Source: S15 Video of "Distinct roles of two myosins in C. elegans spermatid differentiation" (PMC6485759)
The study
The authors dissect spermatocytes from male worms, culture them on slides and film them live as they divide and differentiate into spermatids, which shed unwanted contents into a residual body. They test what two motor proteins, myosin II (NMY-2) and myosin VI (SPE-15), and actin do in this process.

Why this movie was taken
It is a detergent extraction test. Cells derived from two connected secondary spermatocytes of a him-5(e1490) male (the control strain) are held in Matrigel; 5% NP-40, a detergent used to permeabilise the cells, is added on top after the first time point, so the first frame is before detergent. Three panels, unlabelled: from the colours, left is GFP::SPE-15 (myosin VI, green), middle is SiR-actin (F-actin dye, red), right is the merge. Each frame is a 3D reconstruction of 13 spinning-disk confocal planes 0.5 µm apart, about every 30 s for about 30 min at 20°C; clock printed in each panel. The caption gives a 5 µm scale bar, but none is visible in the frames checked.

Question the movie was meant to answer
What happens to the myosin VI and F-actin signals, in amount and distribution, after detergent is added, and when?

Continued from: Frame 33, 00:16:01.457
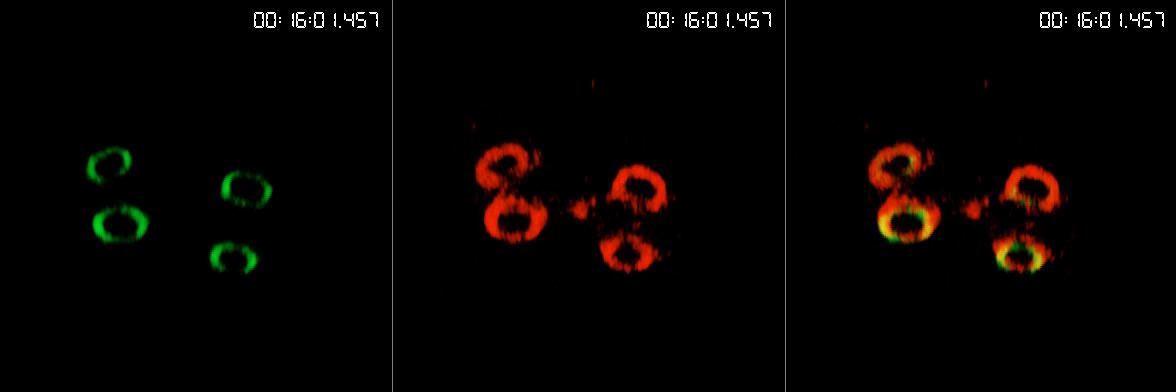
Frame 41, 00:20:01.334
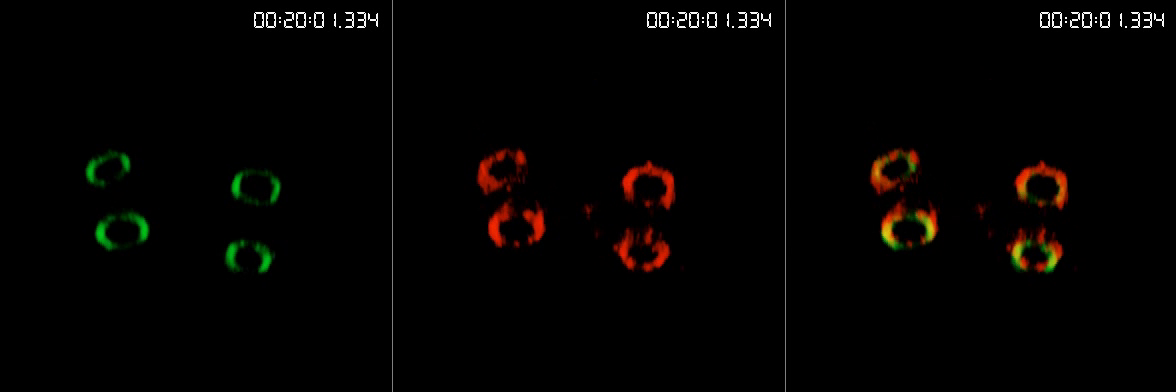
The neck collars are now losing F-actin faster than myosin VI: over these four minutes neck SiR-actin falls by about two fifths and GFP::SPE-15 by about a sixth. The strands joining the two left collars last until about 18:30 and have parted by 19:01, while the bridge remnant crumbles to a few specks. By 20:01 the upper left collar is a ragged, broken C, the upper right one gapes on its lower side, and the lower two are frayed toward their former residual bodies and thin on their outer sides.

All four SPE-15 rings keep their size and place, thin and uneven, with the lower left still complete even where its F-actin is failing. Earlier, SPE-15 left collars still rich in actin; now it stays on collars that are losing actin. Both weaken simple co-anchoring on bulk actin. The remaining SPE-15 may be held by a few surviving filaments too sparse to detect, or by another neck component. SiR-actin bleaching or dye loss could exaggerate the difference, though the uneven gaps argue for real local erosion. The SPE-15 rings do not constrict, so this looks like passive extraction, probably without ATP to power contraction.

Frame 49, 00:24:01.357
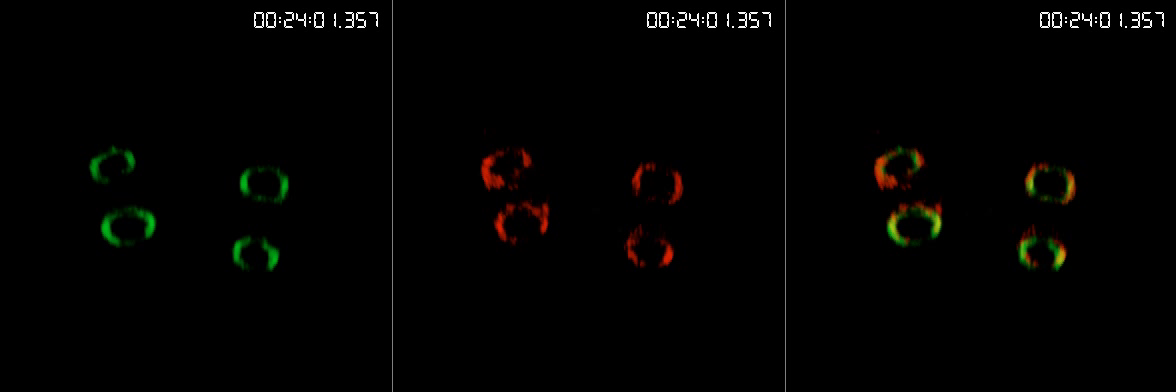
The necks keep losing F-actin while their remaining myosin VI stays almost unchanged, so the two proteins' stabilities are separating further: neck SiR-actin halves in four minutes, whereas GFP::SPE-15 falls by about an eighth. The upper right collar, a thick arch at 20:01, thins gradually and is reduced to two slender side arcs by 24:01, yet its SPE-15 ring still spans the gaps. The lower right collar sheds most of the frayed actin facing its former residual body, and the lower left one becomes thin and broken. The last bridge speck flickers at the detection limit and is not visible at 24:01.

At the upper left neck a ragged F-actin C persists. Its SPE-15 ring is also an open C, and the other rings remain patchy but keep their size.

Slow filament disassembly probably accounts for the thinning, though SiR-actin bleaching or dye loss would look similar. SPE-15 outlasting most detectable actin suggests that bulk F-actin is not the main anchor of this resistant remainder. Tightly bound residual filaments or another detergent-resistant neck component could hold it.

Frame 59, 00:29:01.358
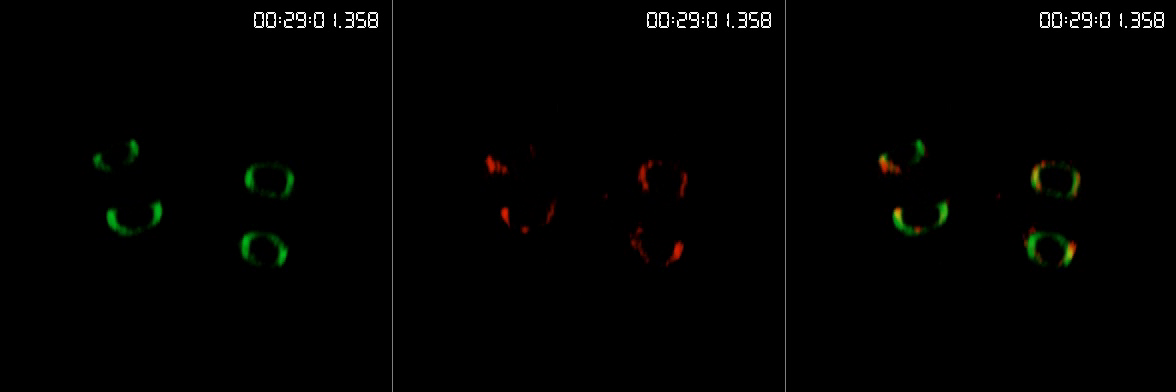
Half an hour after detergent, the necks have lost most of their detectable F-actin but still hold some myosin VI, although its rings are now opening too. The upper left F-actin collar collapses to an outer clump by about 26:30, the lower left one shrinks to patches, and the two right-hand collars become broken arcs.

The lower left GFP::SPE-15 ring, until now the most complete, opens into a U by 27:31 on the side facing its former residual body, after F-actin there had thinned. That order restores some support for actin anchoring, yet SPE-15 persists along its lower arc with little F-actin. Sparse filaments or another neck component probably contribute, while tilt or bleaching could exaggerate the gap. The upper left ring is also reduced to arcs. Both right-hand rings remain nearly closed, but mostly as two strong sides joined by weaker arcs, the lower right one faintest on its outer side.

A faint bridge speck is intermittently detectable, so a trace of that actin probably survives.

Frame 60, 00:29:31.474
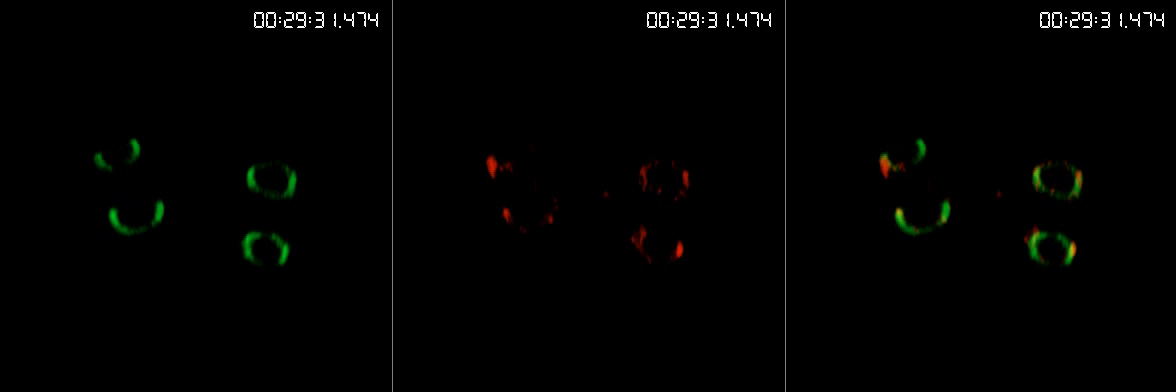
The necks change little in the last half minute: myosin VI still marks all four while only remnants of F-actin remain. The two left GFP::SPE-15 rings stay open arcs and the two right ones nearly closed. The lower right ring stays weak along its lower, outer side.

SiR-actin patches shift within the collars. The strand on the inner flank of the lower left collar gives way to a small spot, while faint specks return along the lower side of the upper right collar. Such returns suggest that sparse filaments near the detection limit survive in apparent gaps, where they could still help hold SPE-15.

Over the whole movie, spermatid shells lost actin first, then residual bodies, then neck collars. Myosin VI followed two speeds: most neck SPE-15 left between about 8:30 and 13:00, ahead of the neck actin, and about a sixth of the 8:31 signal stayed in place as the actin dwindled. This fits a loosely bound pool plus a small detergent-resistant one, perhaps anchored by residual filaments and another component. Late losses of only about 2% per frame limit how much of the fast phase bleaching could explain.

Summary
The two sister secondary spermatocytes were dividing their contents between four spermatids and actin-rich residual bodies. Before detergent, GFP::SPE-15 formed four solid bodies at the probable necks between spermatids and residual bodies, where SPE-15 gathers in untreated cells, while the spermatids were too dim to see. NP-40 effects appeared from about 2:00: SPE-15 cleared from the centres and by 4:01 marked four rings. From about 4:00 to 8:30, SiR-actin brightened almost fivefold and outlined weak spermatid shells, more likely through dye entry than polymerisation. Actin was then lost in order. The spermatid shells fragmented by 9:00–10:00, and the residual bodies eroded from about 8:00 to 13:00, leaving F-actin collars that matched the SPE-15 rings. The bridge dwindled to a few specks by 20:01, and the collars to patches by 29:31. Myosin VI was lost at two speeds: quickly from about 8:30 to 13:00, when neck signal fell to just over a third, then slowly in place. At 29:31 both left rings were open arcs and both right ones nearly closed. The rings kept their diameter, so this looks like passive extraction rather than constriction.

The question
Partly answered. Myosin VI loses its central signal by 4:01 but little of its total until about 7:30. At the necks it halves between 8:31 and 11:01, then falls slowly to about a sixth of its 8:31 level at 29:31. F-actin signal first rises, peaking at 8:31, then retreats to collars matching the rings (13:01–16:01) and finally to remnants. Neck F-actin barely changes until 10:01, keeps about two thirds at 13:01 and about a twentieth at 29:01. So most neck myosin VI leaves before neck actin does, and only a small remainder outlasts it. The movie shows that detergent-resistant remainder but not what holds it. Exact amounts are uncertain because the display is nearly saturated early, overlying residual-body actin is counted at the necks, bleaching and SiR-actin entry or stabilisation affect the signals, and there is no matched movie without detergent and no membrane marker here.

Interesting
1. Myosin VI behaves as two pools. Most leaves necks still rich in F-actin (8:30–13:00), for example along the lower side of the upper right ring, yet the rest persists where F-actin is barely detectable (20:01–29:31). A loosely bound pool may wash out, leaving SPE-15 on a few filaments or another neck component. The order is fairly certain, the cause is not. Test by adding latrunculin or an actin-severing protein after extraction, and by using SPE-15 lacking its motor or cargo-binding domain, with a bleaching control.

2. Neck actin resists longer than actin in the shells and residual bodies, so neck filaments may be specially crosslinked. I am moderately confident, since the order is clear. The collars do not erode only toward the former residual bodies; their outer sides thin too, and ring tilt may exaggerate gaps. Test by locating crosslinkers and NMY-2, with electron microscopy of extracted cells.

3. The left and right ring pairs move apart by about a fifth between 8:31 and 29:31, as the bridge erodes, while spacing within each pair changes little. They had already separated by about a sixth between 3:31 and 8:31, while the bridge was intact and rings within each pair also spread, so early swelling probably contributed. The bridge may have held the sisters together, and something undetected may still link each pair. Confidence is low, because gel flow could do this. Test with beads in the Matrigel, a membrane marker, and laser cutting of the bridge.

